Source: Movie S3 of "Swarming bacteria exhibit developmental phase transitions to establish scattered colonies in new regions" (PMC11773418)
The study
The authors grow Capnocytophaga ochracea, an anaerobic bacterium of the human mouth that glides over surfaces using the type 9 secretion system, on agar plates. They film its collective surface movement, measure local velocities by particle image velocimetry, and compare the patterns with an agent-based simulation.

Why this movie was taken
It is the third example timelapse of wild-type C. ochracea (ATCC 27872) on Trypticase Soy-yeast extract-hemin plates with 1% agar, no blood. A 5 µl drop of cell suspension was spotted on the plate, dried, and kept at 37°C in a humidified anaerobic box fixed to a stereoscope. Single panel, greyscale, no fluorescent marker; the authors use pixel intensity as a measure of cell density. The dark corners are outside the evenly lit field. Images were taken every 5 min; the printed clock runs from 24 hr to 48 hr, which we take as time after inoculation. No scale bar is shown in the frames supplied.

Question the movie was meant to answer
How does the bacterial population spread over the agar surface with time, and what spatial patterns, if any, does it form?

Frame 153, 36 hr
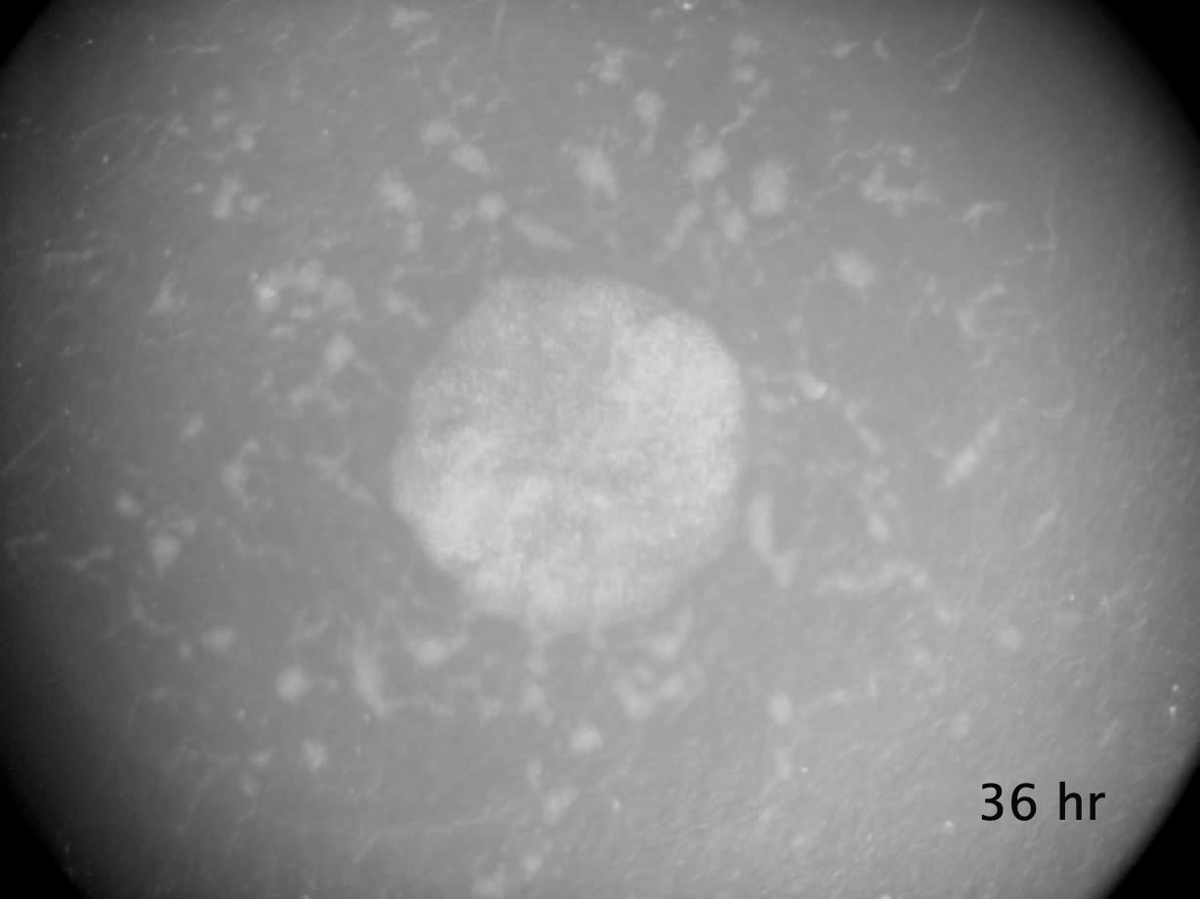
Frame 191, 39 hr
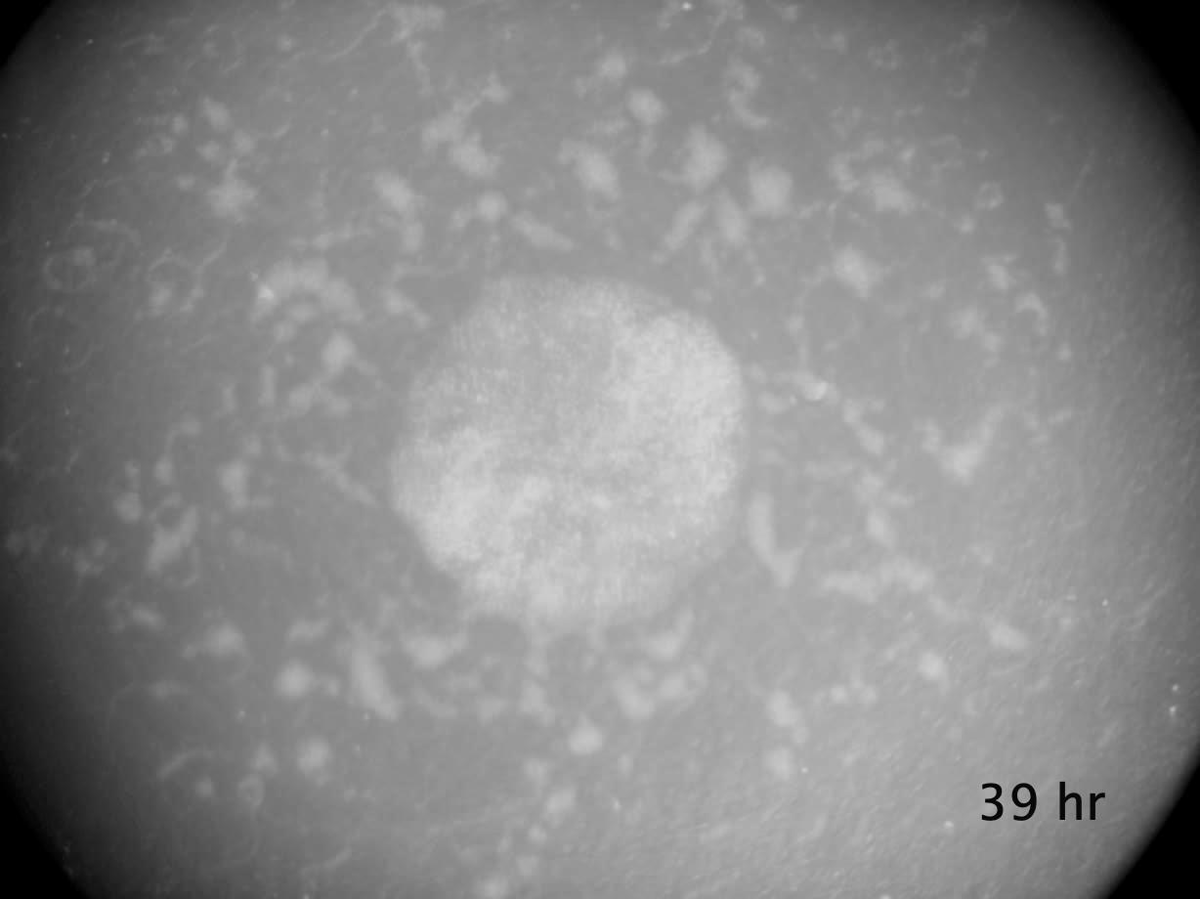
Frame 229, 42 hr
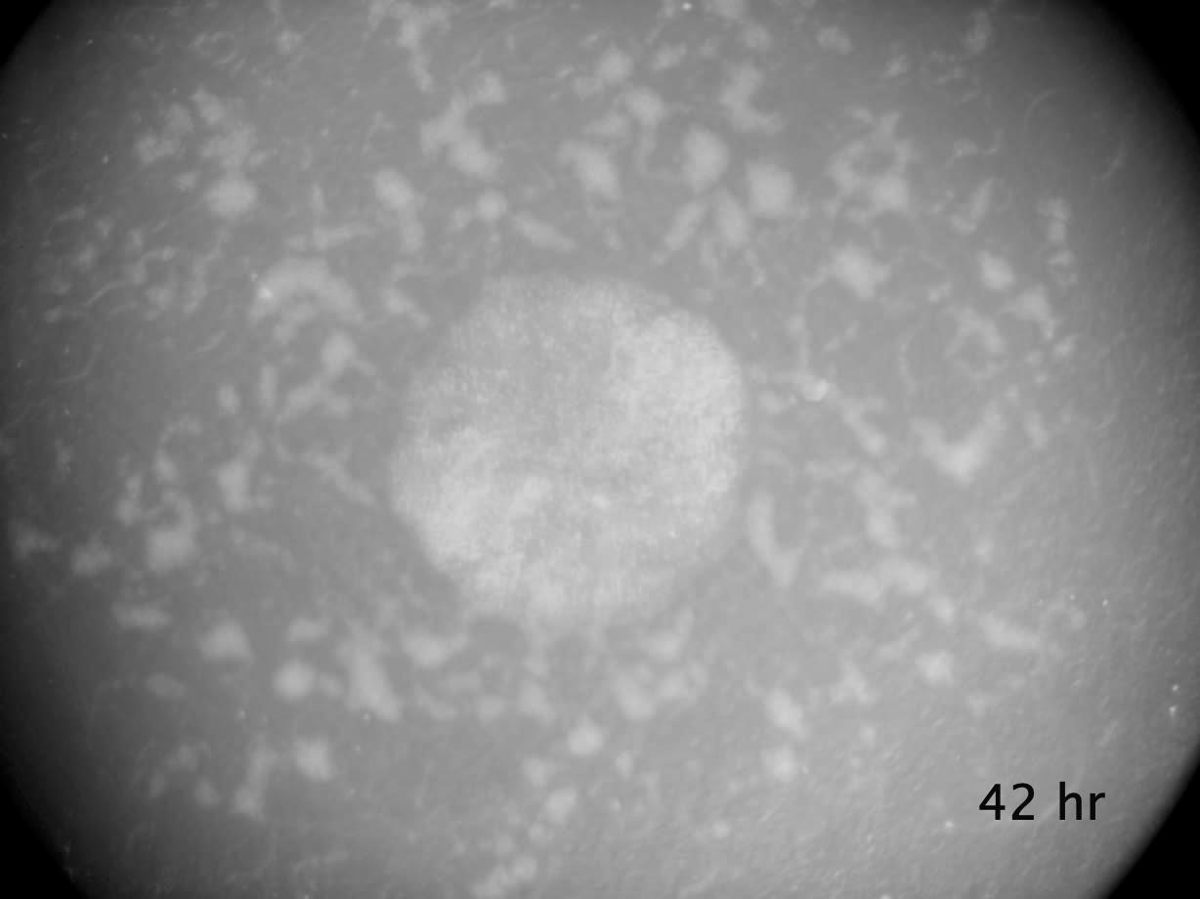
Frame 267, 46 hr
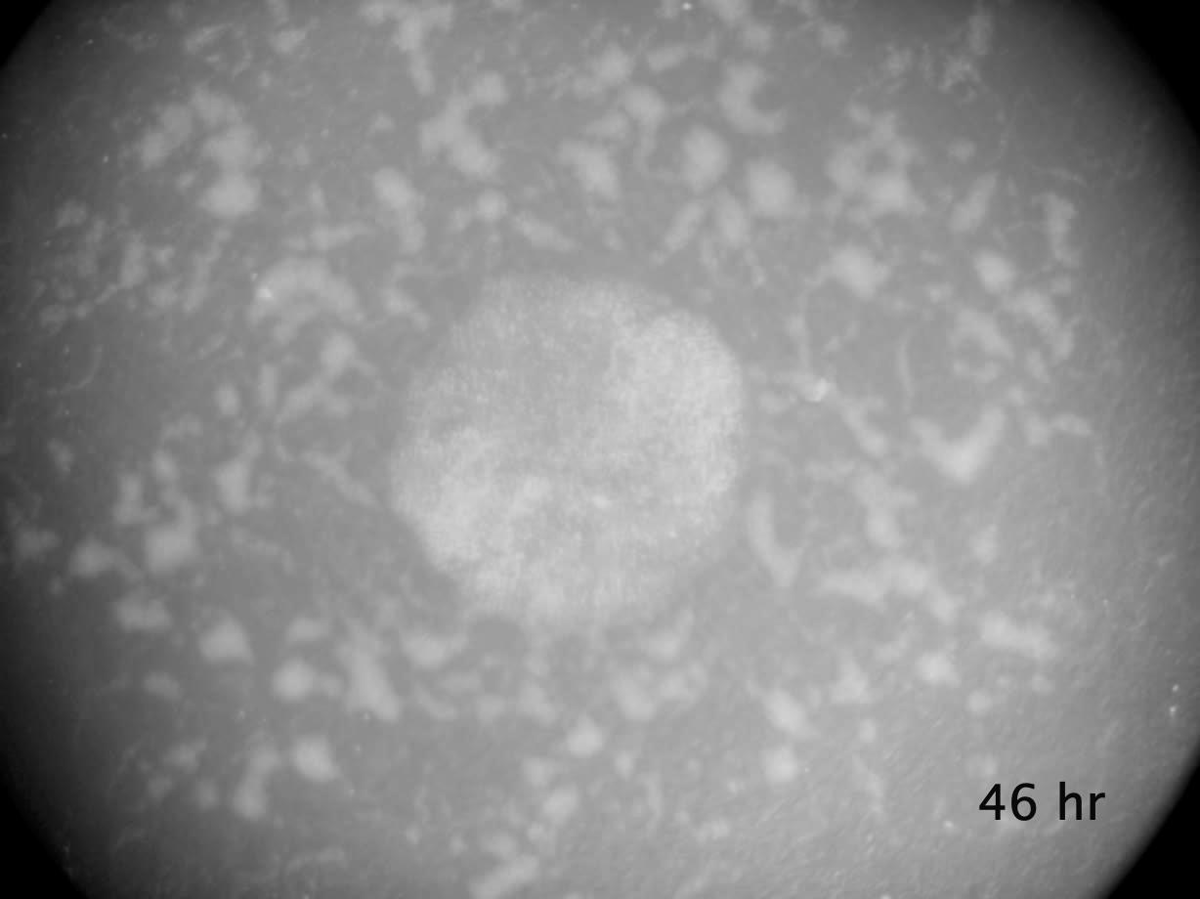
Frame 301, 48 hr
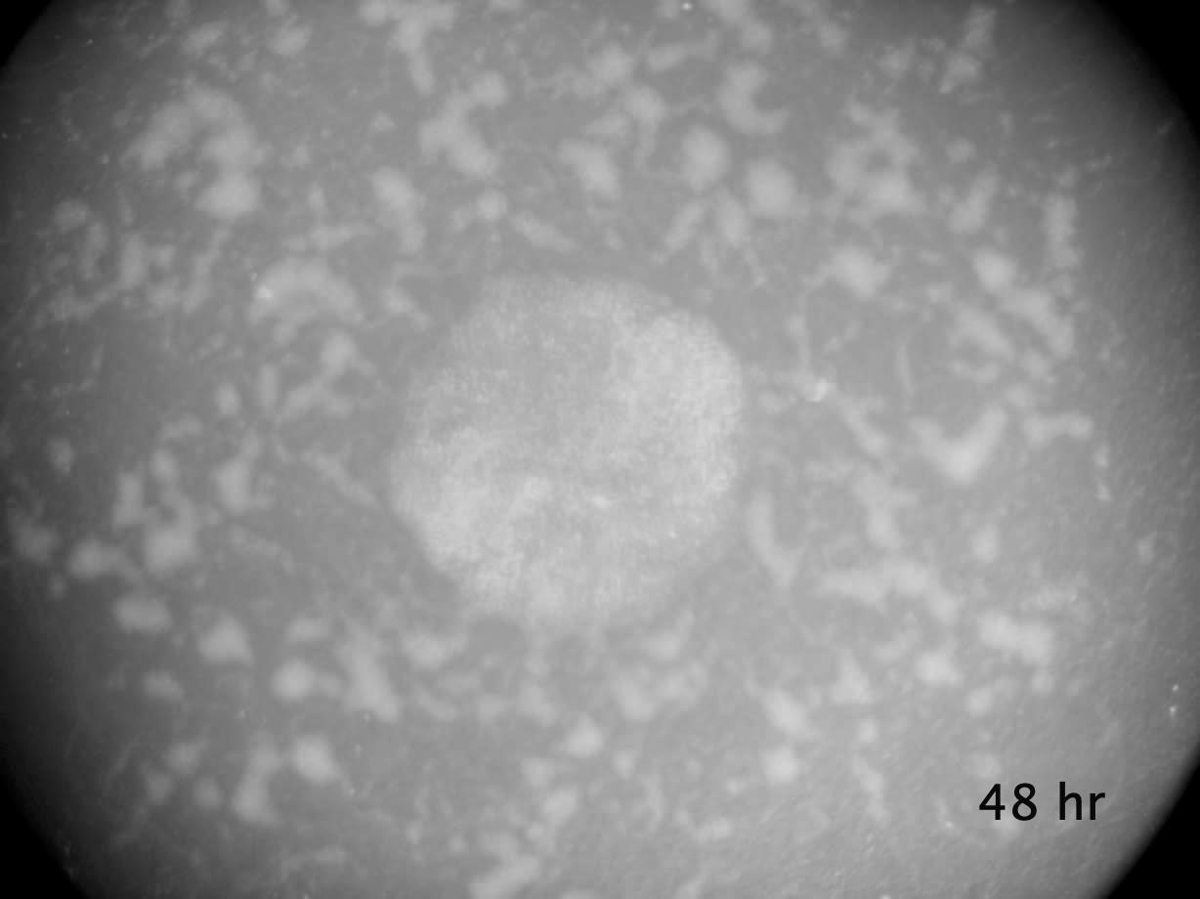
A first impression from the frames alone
Thin loops expand, enclose sparse centres or a clump, then break into streaks. Frames, with the earlier notes: a loop beside a dense clump roughly doubles its width in under three hours. A separate faint arc opens into a nearly closed ring about a quarter as wide as the patch, then fragments. Established knowledge: in C. gingivalis, swarms move in circles and new circles spread from old ones. Inference: these loops could be orbiting cells at the rim of a vortex, or a band expanding from a local source without rotation. A closed curve that widens and does not last is unlike growth of a microcolony.

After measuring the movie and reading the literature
Expanding bacterial rings are travelling fronts, already reported
The thin loops at the edge of this gliding-bacteria swarm are real bands that travel outward, mostly leave the ground clear behind them and end as clumps, and the source paper already shows such rings.

As a Capnocytophaga ochracea swarm spreads over soft agar, thin loops open near its edge, widen over hours and break into spots. Does the loop move outward, or do cells circle along it? The second cannot be tested here: cells are not resolved and frames are five minutes apart.

The loops are real. The movie is stable, with no repeated frames. Four of five loops examined widen; the one beside a clump grows about 1.7-fold in 2.7 hours. Three of eight tracked sectors move outward cleanly at 0.35-0.38 px per frame; two are slower, one is no better than its scrambled control, and two failed. Behind the band the ground mostly clears: 208 of 254 sampled pulses lost over 80% of their rise within 45 frames, 32 partly, 14 not. That argues against spots lighting in turn and against growth at a rim. Some pulses stay because fronts stall into clumps.

Rotation is uncertain. The pattern on the rim drifts counterclockwise in five of five loops here and in two of four in the replicates. The drift is small, mostly inside the spread of random positions, and in one loop it exceeds the slower sector's outward speed. The paper's own analysis of this swarm finds equal clockwise and counterclockwise flow, and slightly more convergence than divergence (Fig. S8). Those are whole-field counts, but they speak against a strong claim of either rotation or general divergence.

Loops also appear in both other raw movies. In one, a hook closes into a ring, widens and condenses into about five clumps.

The source paper already reports this: fireworks, flowers that divide into half circles, waves and scattered microcolonies. Its Figure 3 shows thin rings with outward vectors, Figure 5 compares rings with a simulation, and its PIV movies mark these fronts. C. gingivalis is also known to swarm in circles that spawn new circles. The finding is not new.

One possible extra did not hold up as a general property. On hand-chosen lines, 9 of 17 points saw a second front 4-10 hours after the first, one event per movie. Across the swarm, though, repeated pulses were only slightly commoner than in shuffled data, 62 against 44 of 1200 points. Whether the surface recovers and carries a new wave, or a separate late swarm arrives, is untested. Sparse labelled cells filmed at shorter intervals would settle this and the orbiting question.

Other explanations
1) Spots brightening in sequence (0.03): against, continuous tracks and 208 of 254 pulses clearing.
2) Cells orbiting the rim, added to expansion (0.3, not exclusive): for, slow counterclockwise drift in 7 of 9 loops, the paper's vorticity text, vortex-like C. gingivalis swarming; against, no bias in Fig. S8C, drift mostly within null spread. Cell motion untested.
3) Growth of a ring microcolony (0.03): cannot explain clearing; growth does fit the later lasting clumps.
4) Drift, focus or display artefact (0.01): stable registration.
5) Moving wetting-fluid edge rather than cell density (0.1): grey contrast cannot separate them; bands ending as lasting clumps favour cells.

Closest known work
PMC11773418 (opened): nearest; same rings, same movie. Left over: the count of clearing pulses, which only quantifies what Fig. 3 shows. 
PMC10434198 (opened): C. gingivalis swarms in circles and new circles propagate from the edge of an initial circular swarm, vortexing at about 20 um/min; different species, no thin clearing fronts in the passages read. It cites Nakane 2021 on flavobacterial vortices (not opened; not found by search). 
PMC8481357 (abstract only): F. johnsoniae microcolonies move and merge; not rings. 
PMC8570273 (abstract only): Myxococcus travelling ripples; different motility.

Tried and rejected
Chord widths locked on static specks. Sector tracking failed in B right and C top; A right matched its null. Repeat fronts as a general property: near surrogate rate. A firm rotation bias: sign shared but small, contradicted by Fig. S8C. First S1/S2 kymograph run returned nothing; redone on crops.

